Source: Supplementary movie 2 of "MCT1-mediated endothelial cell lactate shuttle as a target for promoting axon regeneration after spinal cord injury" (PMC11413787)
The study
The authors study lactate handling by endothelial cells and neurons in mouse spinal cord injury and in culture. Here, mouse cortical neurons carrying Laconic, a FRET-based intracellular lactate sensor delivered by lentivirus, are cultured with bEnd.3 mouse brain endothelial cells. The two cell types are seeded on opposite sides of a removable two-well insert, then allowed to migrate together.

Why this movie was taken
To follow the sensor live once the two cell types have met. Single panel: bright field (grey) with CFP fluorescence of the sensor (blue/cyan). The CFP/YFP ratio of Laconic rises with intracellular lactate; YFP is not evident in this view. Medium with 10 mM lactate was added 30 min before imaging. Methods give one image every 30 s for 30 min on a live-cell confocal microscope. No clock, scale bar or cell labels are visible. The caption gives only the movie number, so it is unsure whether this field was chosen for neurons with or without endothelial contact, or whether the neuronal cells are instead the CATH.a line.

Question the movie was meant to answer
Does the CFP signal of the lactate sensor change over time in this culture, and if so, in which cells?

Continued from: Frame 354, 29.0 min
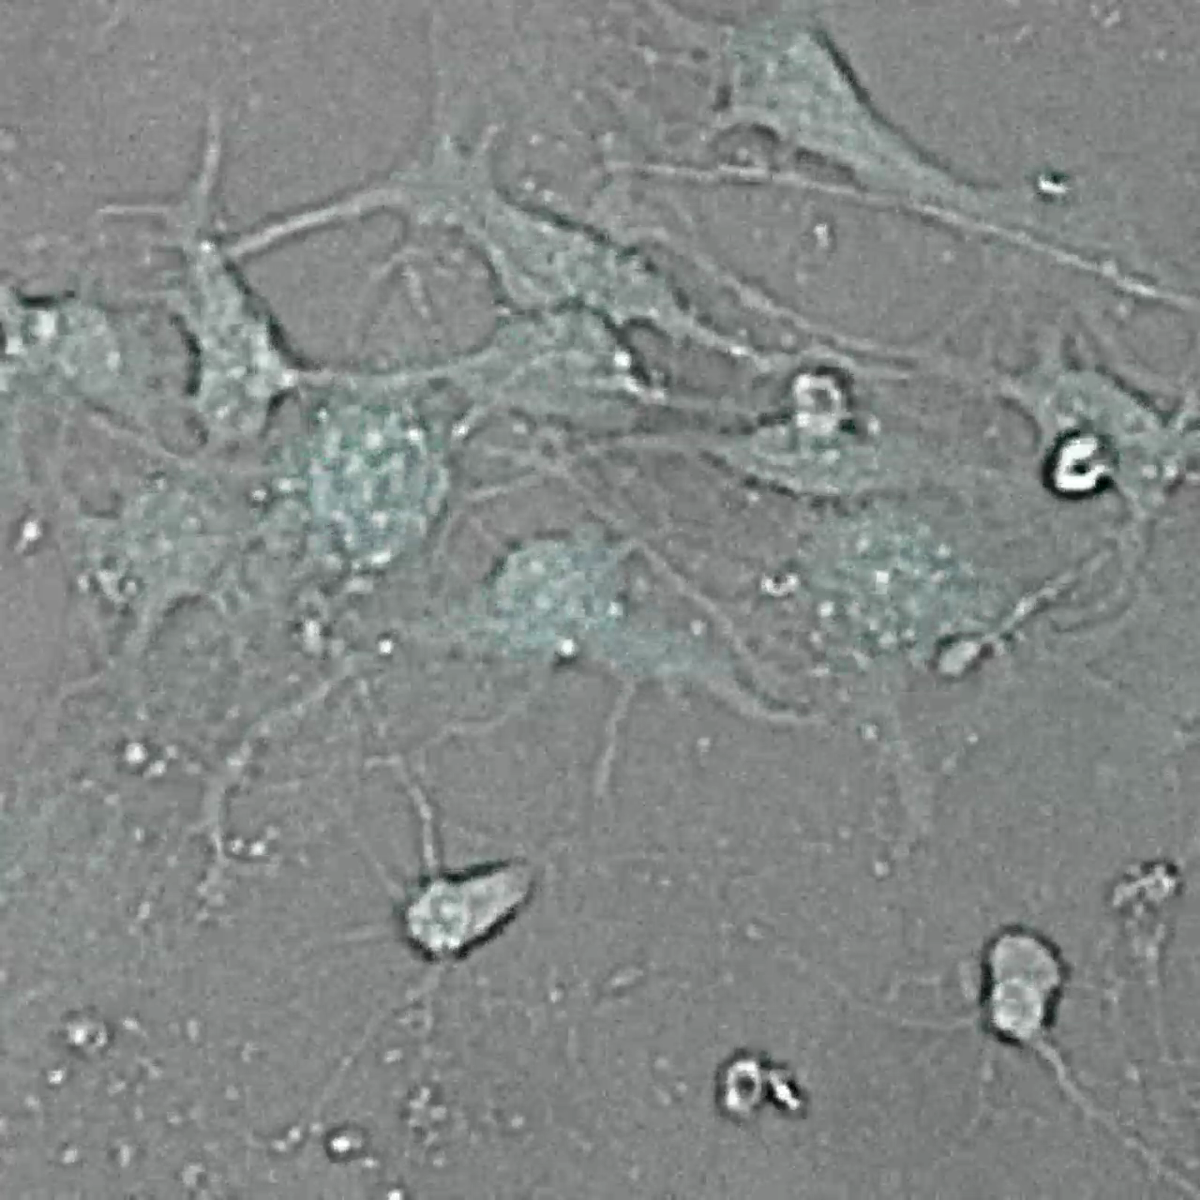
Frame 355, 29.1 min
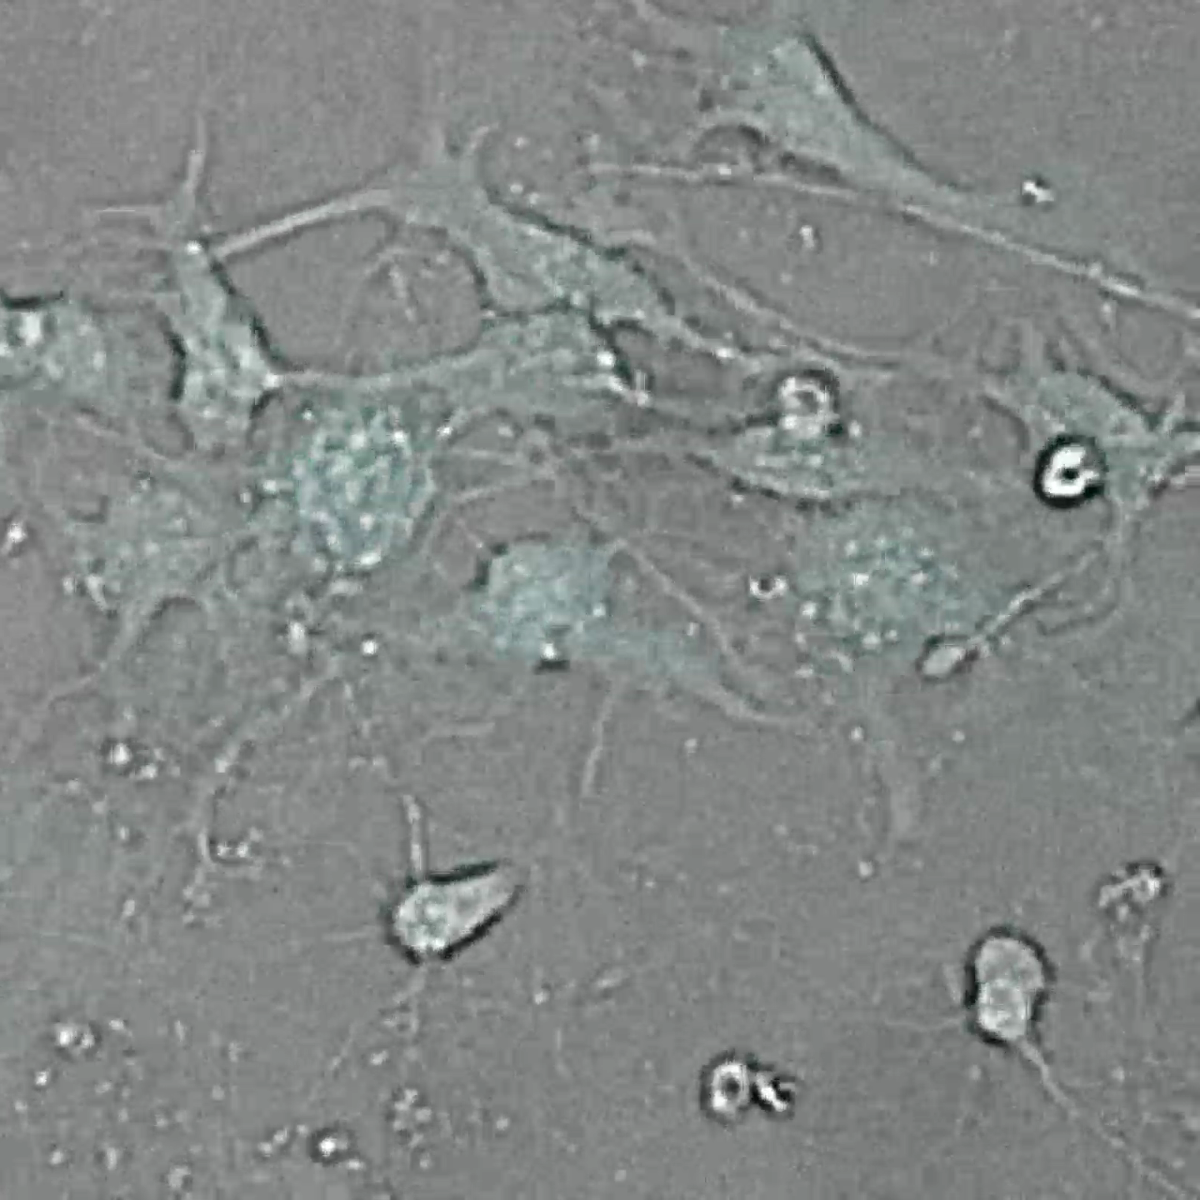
The neurons and spread cells keep the same sensor state over this half-minute step, with CFP in the same spread cells and both neuron-like somata and no clear change in any one of them. All cells and debris shift sideways together, so this is stage or sample drift and not migration.

The left-hand neuron's ascending neurite loses the stretch just below its bend, so its lower shaft now ends short of the side branch. Adjacent parts keep their places, so the missing stretch is more likely out of focus than broken or retracted. Below the compact bright cell, the slender process has lost the hook it had a few minutes ago and is now short and straight; it has changed shape or passed partly out of view.

Within the brightest spread cell, the larger refractile granules largely keep their arrangement once the shift is allowed for, so these probable lysosomes, endosomes or lipid droplets show no clear transport here. The smooth rounded cell keeps its C-shaped ring, and the edge cell carries both links across the gap unchanged.

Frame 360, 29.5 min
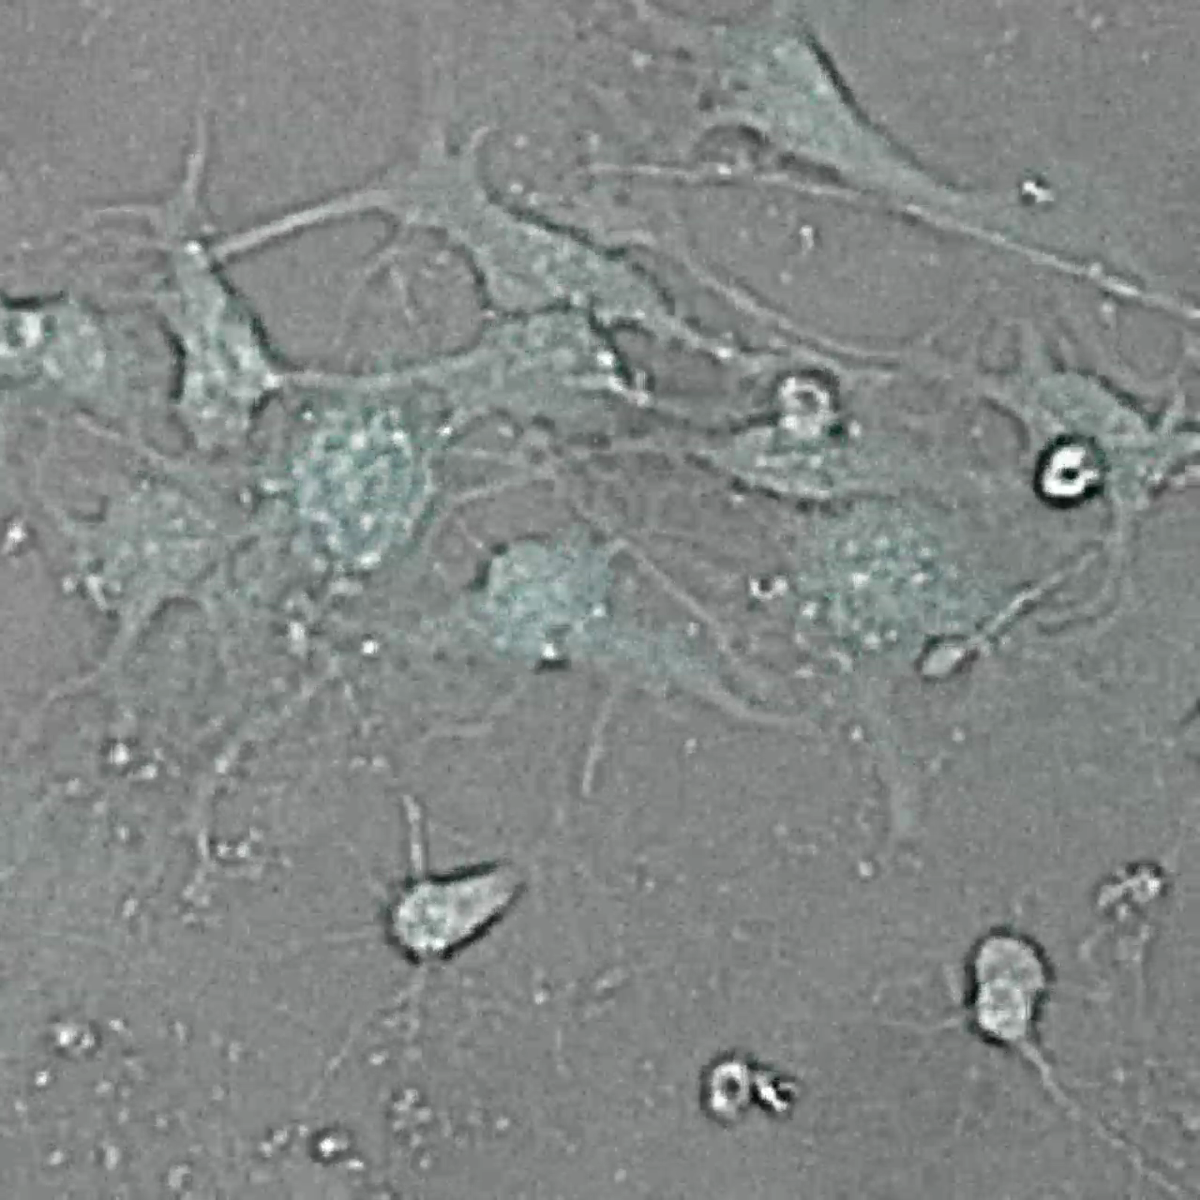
The neurons and spread cells are shown by one repeated image in this interval, so their unchanged CFP is not a further test. From about 25 minutes on, the spread cells have been roughly level on average, and the neuron-like somata, if anything, slightly paler. Without the YFP ratio or a pre-lactate baseline, this late plateau cannot show which cells took lactate up, or whether the sensor is near saturation.

The settled image shows the left-hand neuron's lower shaft separated from its side branch by a faint stretch, and the right-hand neuron's side neurite still traceable. Processes lying at different heights explain this better than growth or retraction. In the brightest spread cell, granules are dense around the centre and the outline is unchanged. The large gap is partly divided by the curved rim and its fan of strands, and the edge cell keeps both links, so these attachments have outlasted the focus changes.

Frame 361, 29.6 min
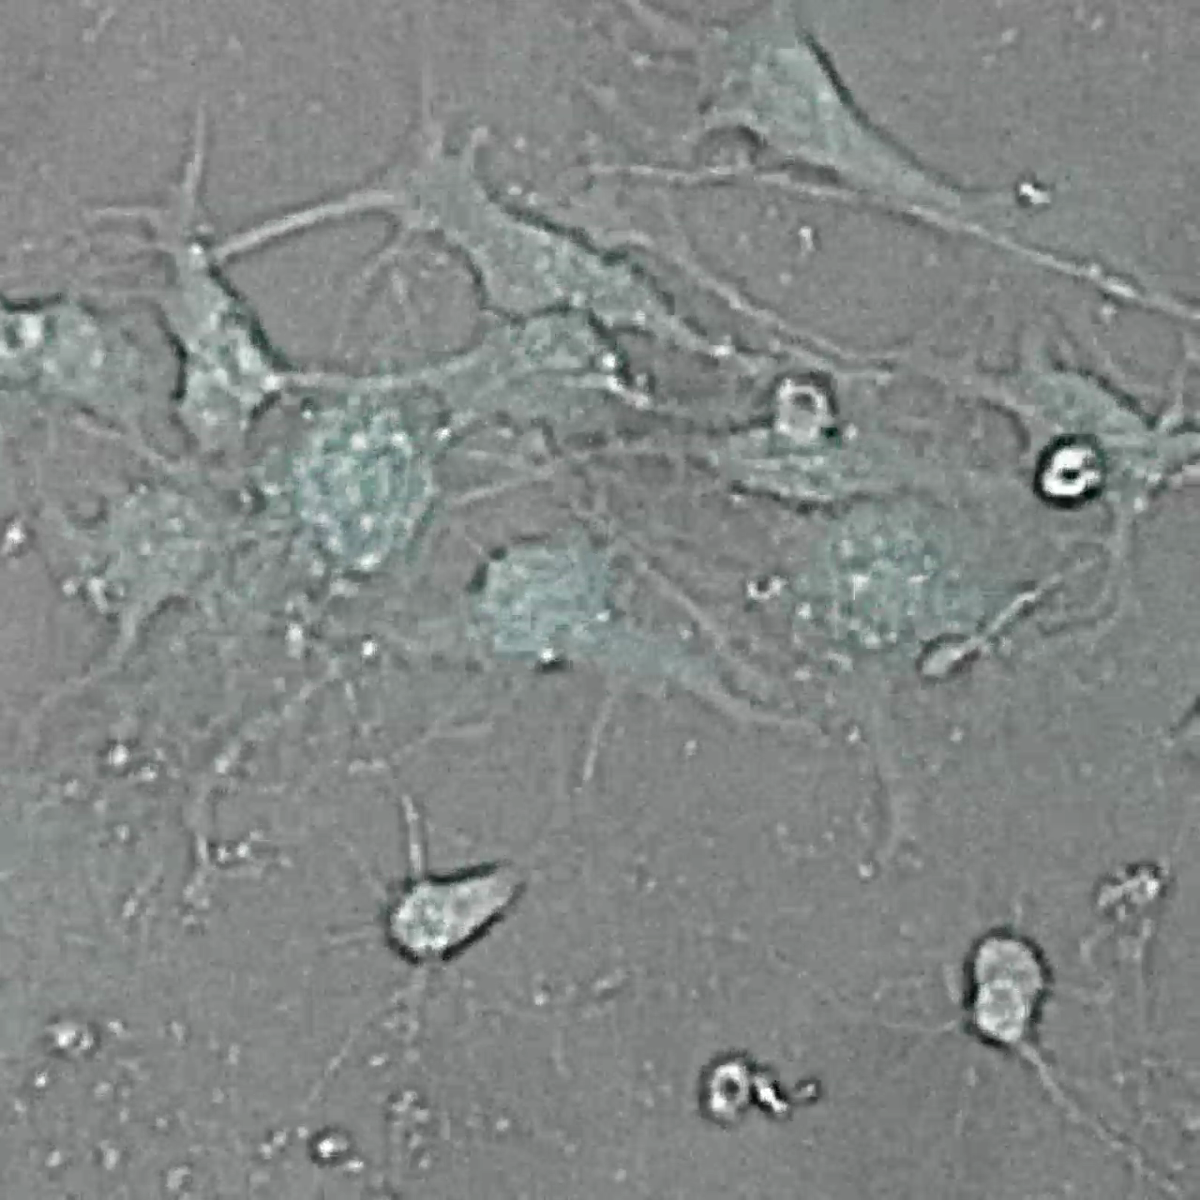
The neurons and spread cells reach the last acquired image in much the same sensor state as the one before: CFP stays in the same spread cells and both neuron-like somata, with no clear change in this half-minute step. Over the whole recording, however, they have lost CFP together, so the steady look of these last minutes is not the whole answer. Bleaching, focus and a shared fall in lactate all remain possible.

The edge cell's neighbour keeps its curved rim and fan of strands in the large gap, and the edge cell keeps both links. The left-hand neuron's ascending neurite still shows its lower shaft separated from the side branch, with the strand toward the compact bright cell in place. Small gains and losses in other fine processes are unreliable at the start of an image and give no evidence of growth or retraction. The smooth rounded cell keeps its C-shaped ring, so there is still no sign of rolling.

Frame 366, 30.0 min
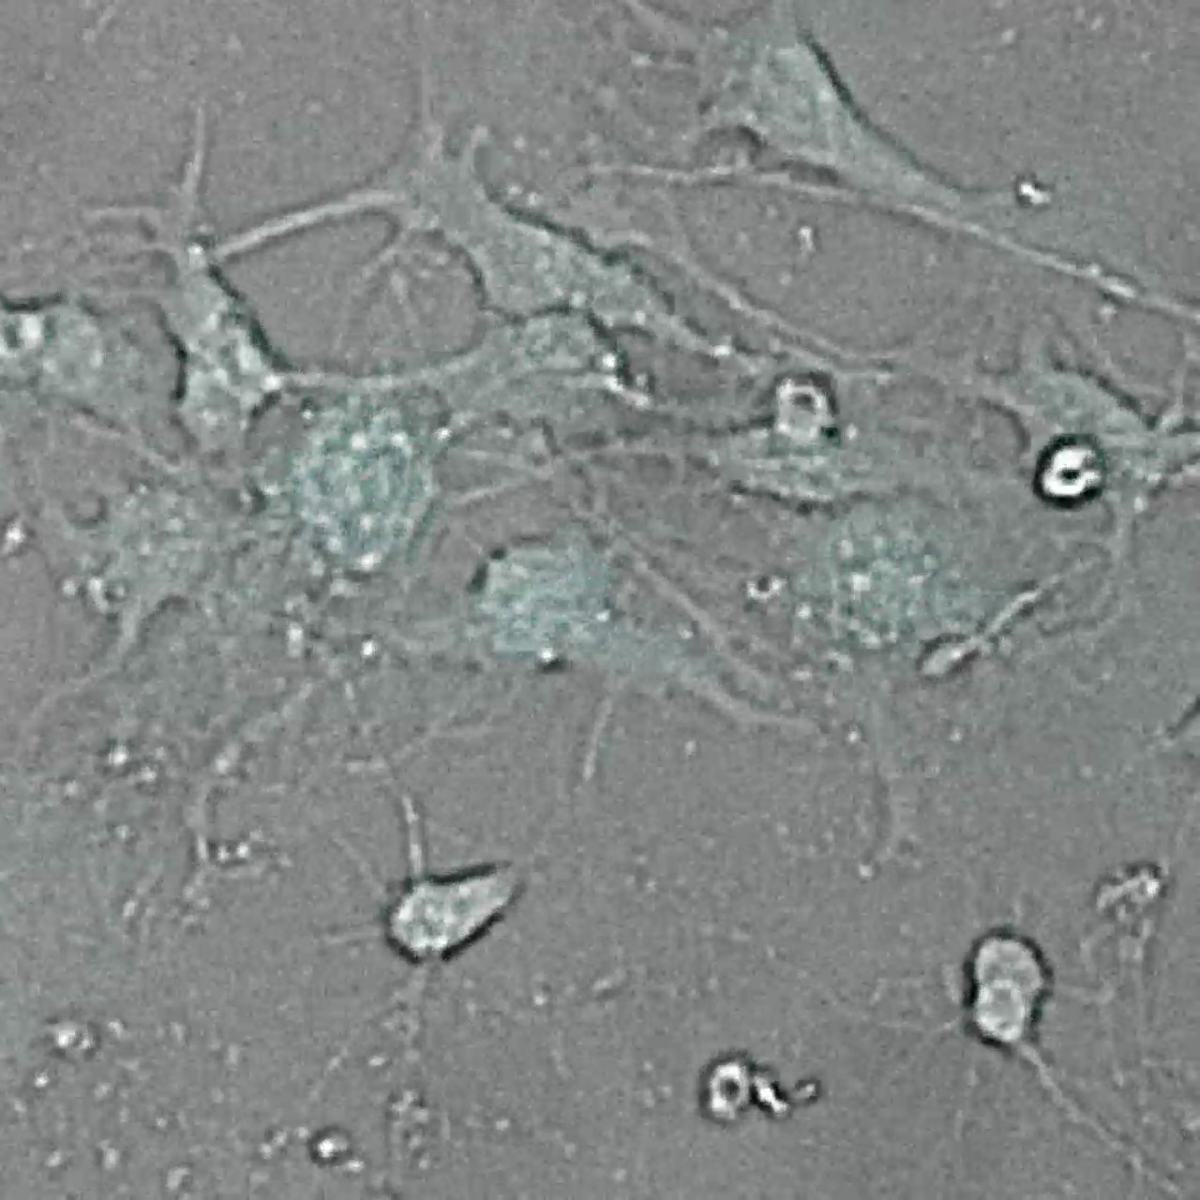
The neurons and spread cells end the recording in one repeated image, so nothing changes biologically in this interval, and its unchanged CFP adds no evidence that could separate balanced lactate entry and use from a near-saturated sensor.

The last image, with its detail filled in, shows the structures that have lasted. The left-hand neuron keeps its fine upper-flank process, its ascending neurite and the side strand running toward the spread cells; that strand follows a branch seen in the first minutes, so it is probably the neuron's own, though contact remains unproven. The neurite from its tapered tip is now too faint to follow across the space to the compact bright cell. The rod keeps its bulb and tail, with no sign of extension. The edge cell keeps both links across the gap, whose far side holds the fan of strands from its neighbour.

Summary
Neurons and neighbouring spread cells share a lactate-rich medium. In other work, monocarboxylate transporters carry lactate across their membranes and lactate dehydrogenase links it to pyruvate; Laconic reports the cytosolic balance, over about 1 µM to 10 mM (PMC3582500). Recording began 30 minutes after loading, so initial uptake was missed.

CFP rose slightly in nearly all cells in the first 2–4 min, eased a little to about 19 min, then fell in all of them, with a sharp shared step near 25 min. By 28–30 min it was about 35–70% below its level at 2–6 min. Neurons and spread cells fell together.

A rounded clear space opened beside the brightest spread cell within about 1.5 min, was widest at 4.5–6 min and narrowed by about 11 min. The edge cell went from two-lobed to tapered by 7.8 min, probably through actomyosin-driven remodelling, while the large gap beside it and the two links across it lasted from start to end. Neurites were dark at first, almost vanished at about 14–18 min and returned bright along the same paths. Focus passing through them explains this; they did not retract and regrow. The main cells remained attached throughout.

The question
CFP does change: it falls over the recording, in spread cells and neuron-like somata alike, and did not recover after the step near 25 min. No cell type stands apart, although single cells differ in how much they lose. By contrast, in the paper's other movie the brightest cell's CFP climbs steadily by about 80%, and no cell here does this. The fall could reflect bleaching, drifting focus, detection or a shared lactate decline; the synchronous step fits focus or detection best.

Without YFP, a pre-lactate baseline or cell markers, the movie cannot show whether lactate changed, which cell type responded, or whether endothelial contact mattered. From frame to frame the last minutes look steady partly because each image, taken every 30 s, is repeated for six frames.

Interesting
1. The spread cells carry CFP and extend tapered, branching processes (26–30 min). They may be transduced glia or neural-line cells and not endothelium; virus carry-over or autofluorescence is possible. Confidence in the shape is high, in identity low. Stain for CD31, GFAP and MAP2, and image unlabelled bEnd.3 controls.

2. The margins of the spread cells open and narrow a clear space within about 10 minutes, and a curved rim with a fan of strands becomes distinct in the large gap after 27 min. Local tension on lasting adhesions is plausible; the space could be a gap between cells or a hole through one, and the strands ribs of a thin protrusion or retraction fibres. Confidence is high that the space opens, moderate that it closes, low for mechanism. Image F-actin and membrane at fixed focus and test blebbistatin.

3. The left-hand neuron sends two fine processes toward the compact bright cell: one from its tapered tip, traceable at 5–7 and again at 27–28 min, and a branch of its ascending neurite, seen at 0–5 and 29–30 min. Confidence is moderate that they persist, low that they touch. Use membrane labels and z-stacks, then ratiometric Laconic with MCT inhibitors to test lactate exchange.

